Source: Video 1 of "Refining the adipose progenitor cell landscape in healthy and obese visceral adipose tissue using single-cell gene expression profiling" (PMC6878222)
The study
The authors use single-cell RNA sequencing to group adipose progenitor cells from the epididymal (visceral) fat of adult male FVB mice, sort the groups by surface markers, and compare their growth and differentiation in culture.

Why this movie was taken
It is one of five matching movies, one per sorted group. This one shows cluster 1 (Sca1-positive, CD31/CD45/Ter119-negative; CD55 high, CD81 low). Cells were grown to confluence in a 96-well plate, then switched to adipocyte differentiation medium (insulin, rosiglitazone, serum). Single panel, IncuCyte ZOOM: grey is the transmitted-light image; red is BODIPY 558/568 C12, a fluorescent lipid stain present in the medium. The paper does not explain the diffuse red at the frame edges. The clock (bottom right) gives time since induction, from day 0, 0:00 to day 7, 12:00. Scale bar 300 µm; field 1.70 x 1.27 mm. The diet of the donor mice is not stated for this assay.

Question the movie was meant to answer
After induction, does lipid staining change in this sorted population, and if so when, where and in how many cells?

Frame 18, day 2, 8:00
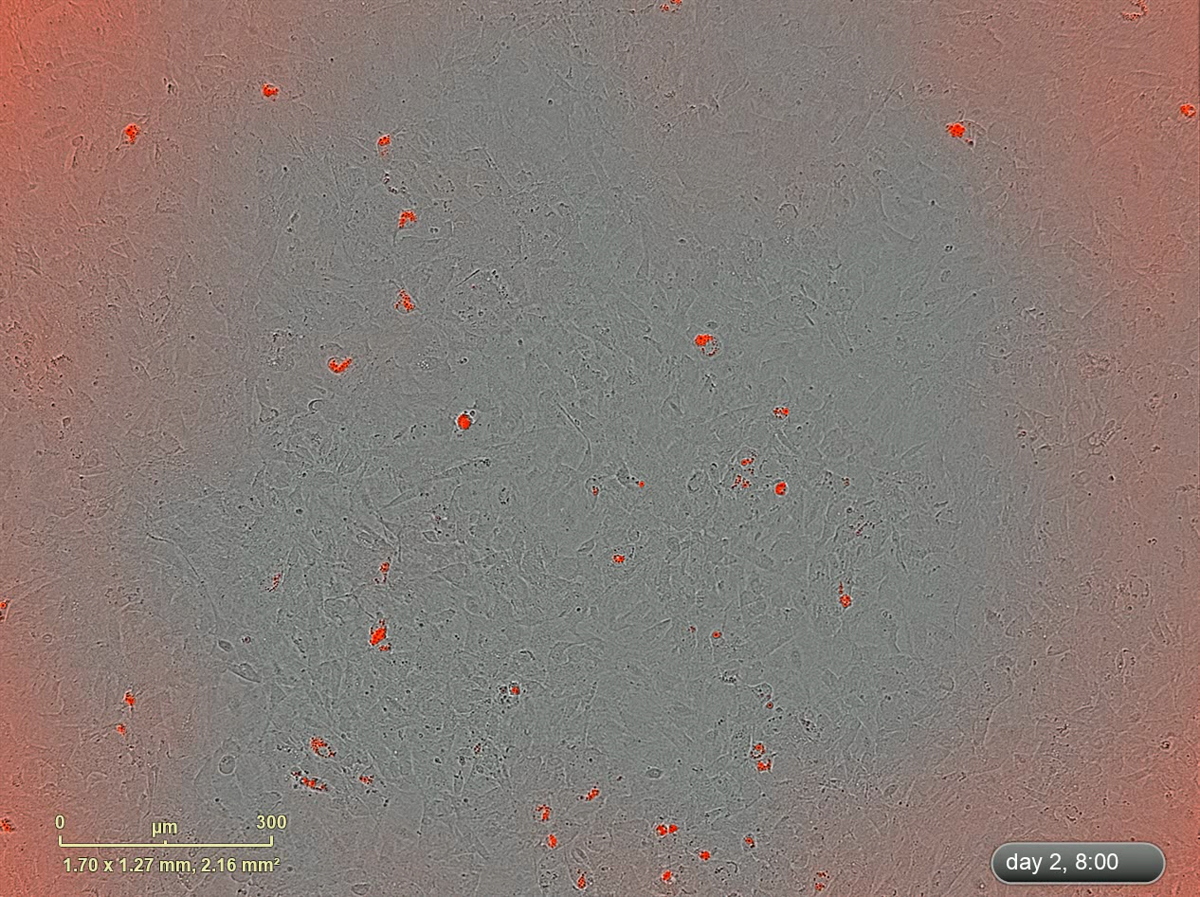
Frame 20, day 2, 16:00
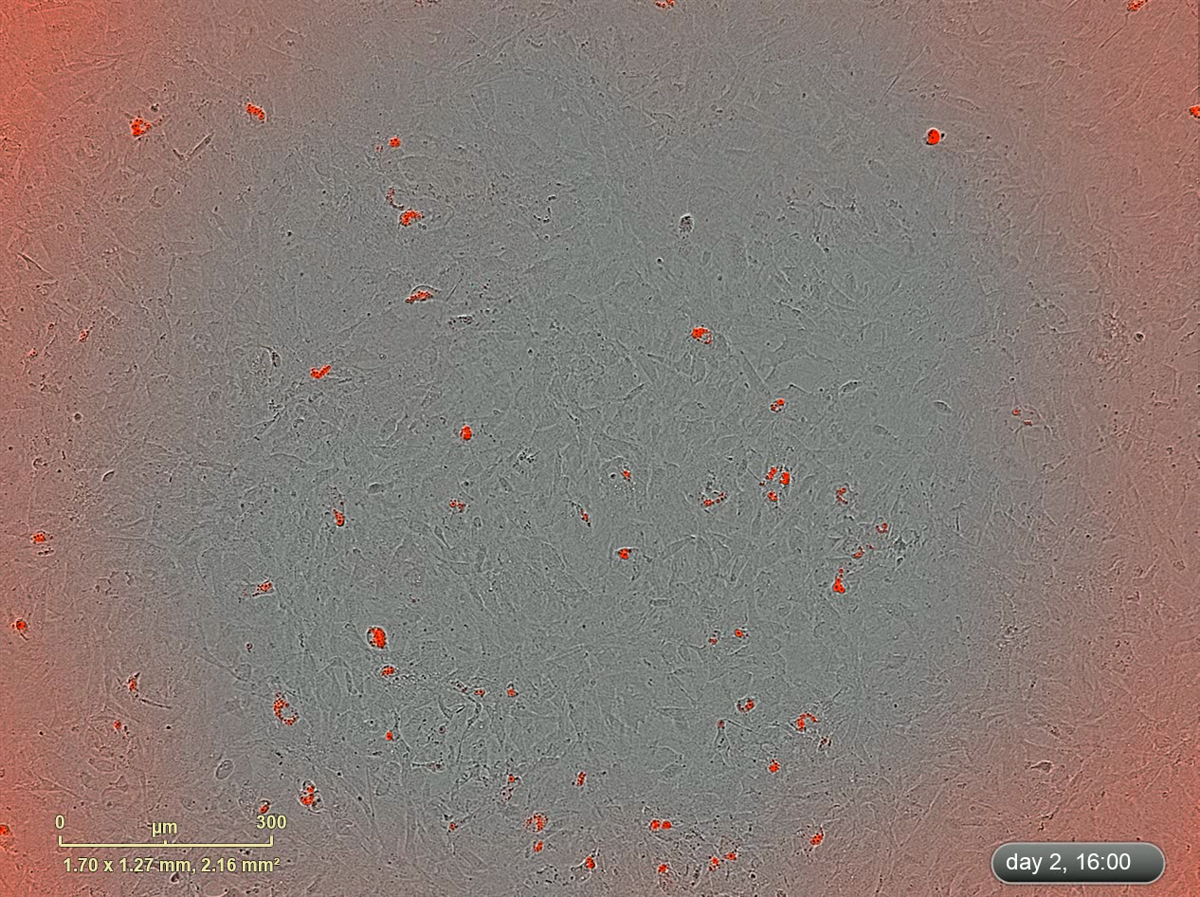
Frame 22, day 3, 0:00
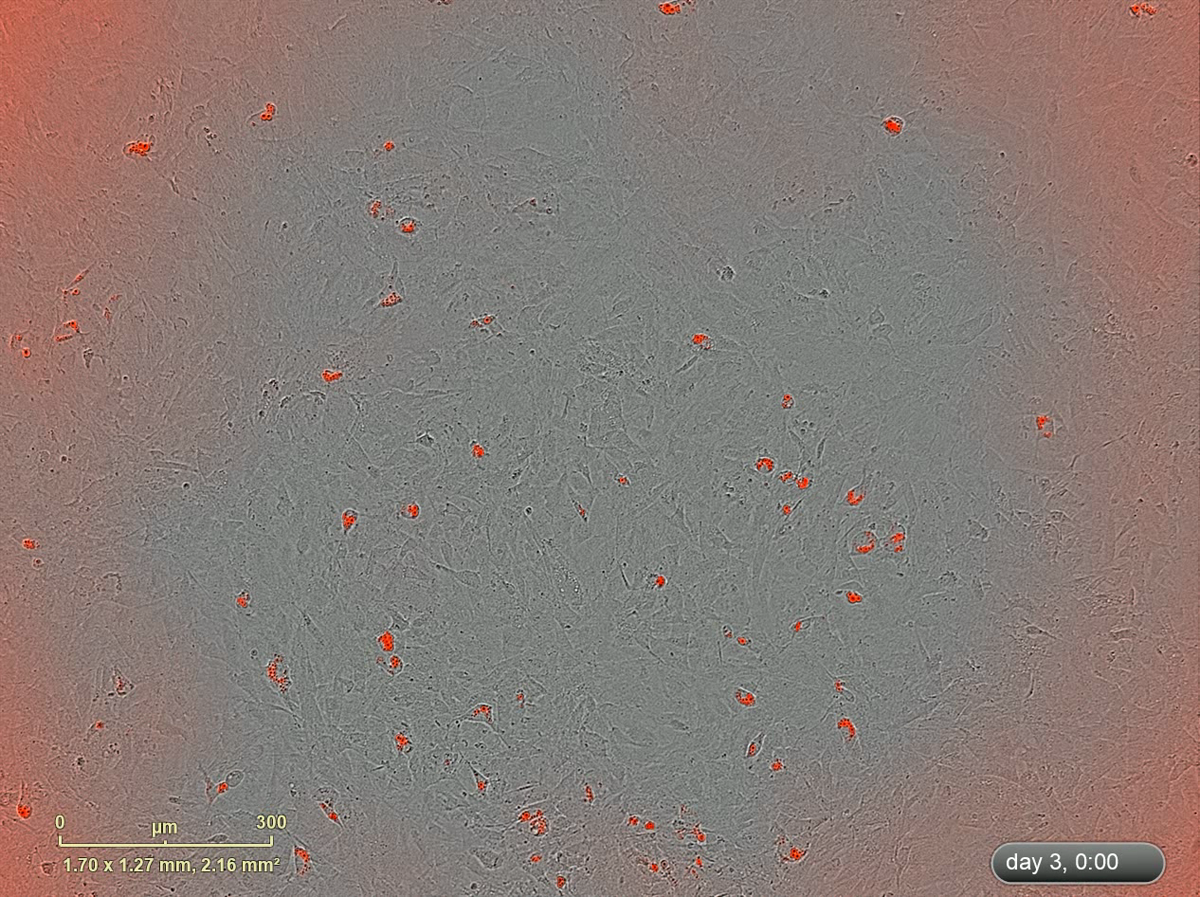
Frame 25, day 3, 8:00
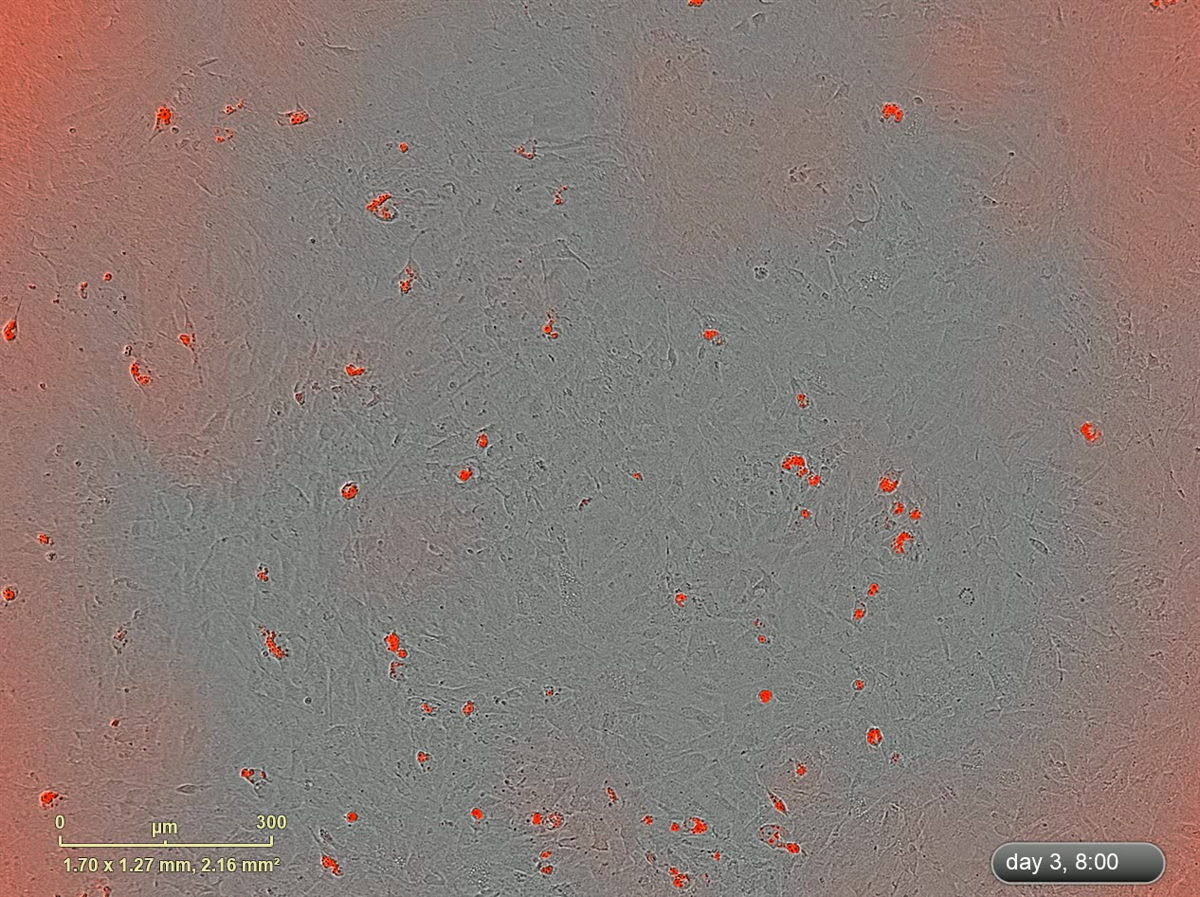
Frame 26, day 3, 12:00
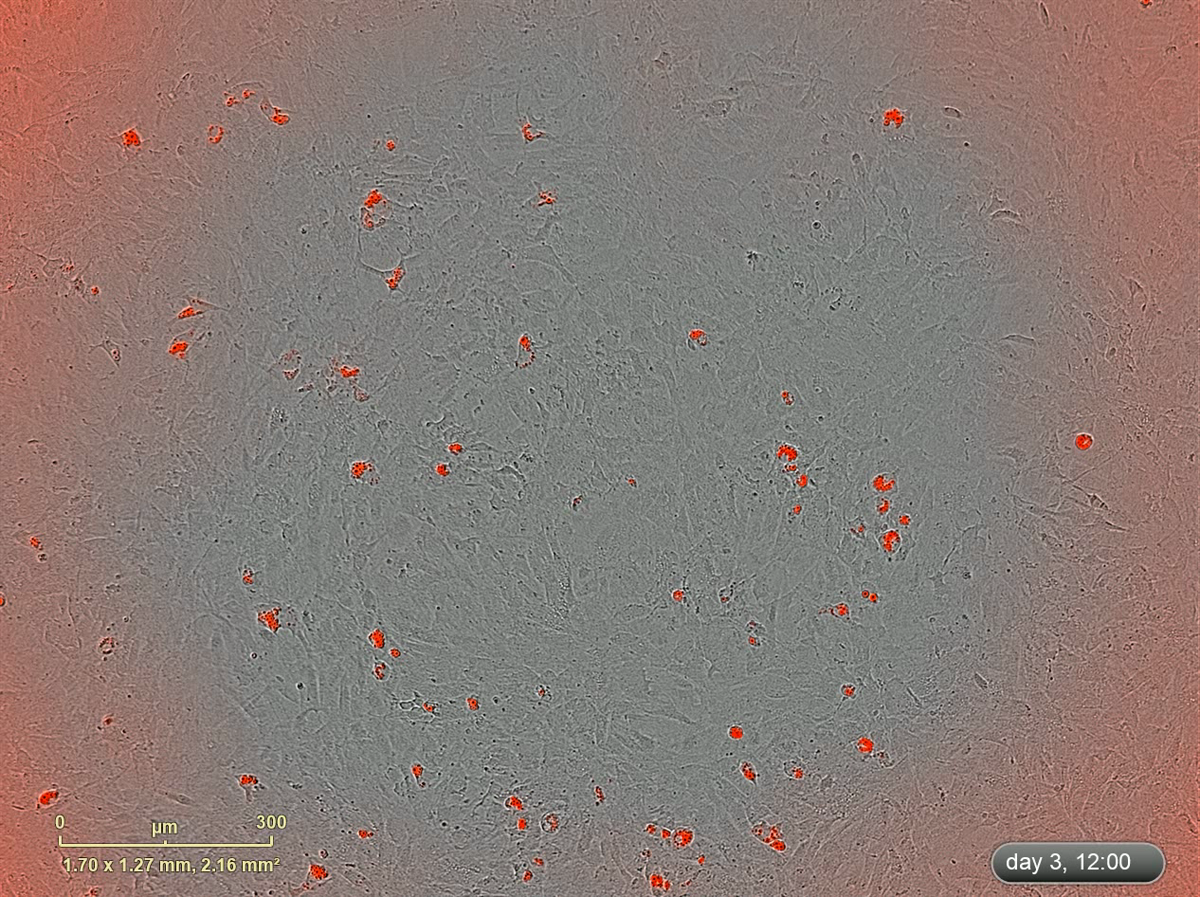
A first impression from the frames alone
Granules visible without label precede BODIPY signal by about a day. Seen: a granular body sits beside a filled cell from about day 2, 8:00. It stays dark and essentially unlabelled through day 3, 0:00, and gains only sparse puncta by day 3, 8:00–12:00. A ring of labelled puncta then occupies about that place at day 3, 20:00. A dark granular patch near the same region at day 1, 0:00–4:00 also precedes the first puncta at day 1, 8:00. Known: BODIPY C12 in the medium can be taken up and esterified, so new droplets fed by outside fatty acid should label quickly; the filled neighbour shows that dye is locally available. Inference: the first granules may be lysosomes or autophagic vesicles, or droplets built by insulin-driven synthesis from glucose before fatty-acid uptake switches on. If so, BODIPY reports when uptake starts rather than when storage starts, and the time gap could stage commitment cell by cell.

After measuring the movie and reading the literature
Grainy cell before lipid dye: faint dye already
A grainy-looking fat-precursor cell seems to lack lipid dye for about a day before turning red, but the movie's colour data show faint red at its place through most of that day, so for this one example the delay mainly reflects when the red becomes bright enough to see.

When fat-cell precursors begin to store lipid, their first droplets are small. The question is whether granules here appear a day before the cell takes up labelled fatty acid, or whether the label is at first too faint to see. Raw fluorescence, organelle markers and label-free lipid imaging are unavailable, so what the granules are is untested.

The visible sequence is there. Dark granules with little visible red lie beside the filled cell from about day 2, 4:45 to day 3, 2:34, and a labelled ring occupies about that place at day 3, 12:00-20:00. Two or three granule groups lie close together and some frame-to-frame links are ambiguous, so it is not proved that one cell made the whole passage.

The unlabelled part fails for one of the two groups measured. The upper group carried a small red excess over background-matched places in 5 of 6 frames from 18 to 23 (4.0-4.8; at most 1.3% of controls as high); frame 19 did not. The excess is not glow from the filled neighbour: at the same distance round that cell or others, no control point matched it in those five frames. Colour compression locates it only to a block of about 16 px. It then rose to 22.9 at frame 26. This meets the first reader's own refutation condition.

Results against my reading: the second group stayed at background in 7 of 7 frames. The day-1 granules had no significant red at frames 8-9, then a hint at 10 and strong red at 11, a lead of hours. One cluster 6 cell was grainy with no displayed red in frames 12-14 and bright by 17-18, though red is clipped there, as in the centre of the main field.

Across movies, texture and weak red rise mainly together one frame before threshold in Video 1 (22 onsets). Granular sites without red first seemed to redden more often, but spatially matched controls left no significant day-scale excess; some intervals only just reach zero and unclipped samples are small.

Figure 5 and the review history show endpoint lipid and no such lag. The nearest work opened finds that label-free imaging shows early droplets a dye shows poorly; BODIPY-C12 uptake is known to be acquired in differentiation.

For this one site, the day-long gap is most likely a detection and display threshold on gradual filling (about 65%, inferred). A lead of hours in a few cells remains possible; separate onset of storage and uptake is not shown (6%).

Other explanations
1. Lysosomes, autophagic vesicles or debris (about 12% for the named group; open for the second group). For: second group unlabelled in an above-floor zone, 7 of 7 frames. Against for the named group: faint red. Untested: no organelle marker.
2. A different cell moves in with label (about 13%). For: several groups, ambiguous links. Against: faint red already present at f18 and f20-23.
3. Droplets made from glucose first, fatty-acid uptake later (about 6%). For: V5 cell grainy with red at floor in f12-14, 8 h between first and last; day-1 granules at f8-9; unmatched V5 sites without weak red reddened more than smooth ones in the unclipped zone (17% of 58 against 3% of 462 at lag 4). Against: with spatial matching no significant excess (V5 unclipped 0 vs 0 at lags 1-4, n=8; V5 floor 8.8% vs 2.8% at lag 4, n=125, CI -0.001 to 0.137; main floor lag 2 6.9% vs 2.2%, n=101, CI -0.001 to 0.113). Two of these intervals only just reach zero, so this is weakened, not excluded.
4. Focus or chance texture (about 4%). Unusually contrasty frames exist (10, 23, 42, 49), but granules persist in ordinary frames.

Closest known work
NEAREST: PMC5951131 (passages opened): label-free CARS in human skeletal stem cells shows small droplets at 24 and 72 h that Oil Red O shows poorly. Same: label-free contrast sees early droplets a dye misses. Differs: fixed cells, another dye, population time points. 
PMC4359155 (passages opened): BODIPY-C12 uptake undetectable in 3T3-L1 preadipocytes, acquired on differentiation; no per-cell onset against granules.
PMC5407891 (passages opened): live phase contrast shows droplets comparably to Oil Red O and BODIPY; no lag.
PMC2663816 (passages opened): single-cell CARS, variable droplet formation tied to insulin response and glucose import; no dye-uptake lag.
PMC9450899, PMC9209483, PMC4849650 (passages opened): lipid uptake, droplet growth, BODIPY-C12 tracking; no such interval in the passages read.
PMC10939124, PMC10011520: search abstracts only.
LEFT AS NEW: only a same-cell interval between granules and BODIPY-C12, which these data do not establish.

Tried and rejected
Fixed-position onset back-tracking loses moving cells after 1-2 frames; its null at long lags is weak. Forward test without spatial matching showed granular sites reddening more often; matching removed a significant positive excess, so not counted, but matching left few unclipped sites (8-31). In V2 and V3 floor zones some matched differences were significantly negative (V2 lag 6; V3 lags 2, 4, 6): dark texture alone is a poor marker of a future adipocyte. V3 unclipped lag 2 and V4 unclipped lags 4-6 have intervals bounded at zero on too few events (n=31, 19) to read. Halo from the filled cell was tested and rejected. Control statistics at f25 returned nan; only its exceedance fraction is defined. Frame 52 nearly repeats frame 51 and was excluded.

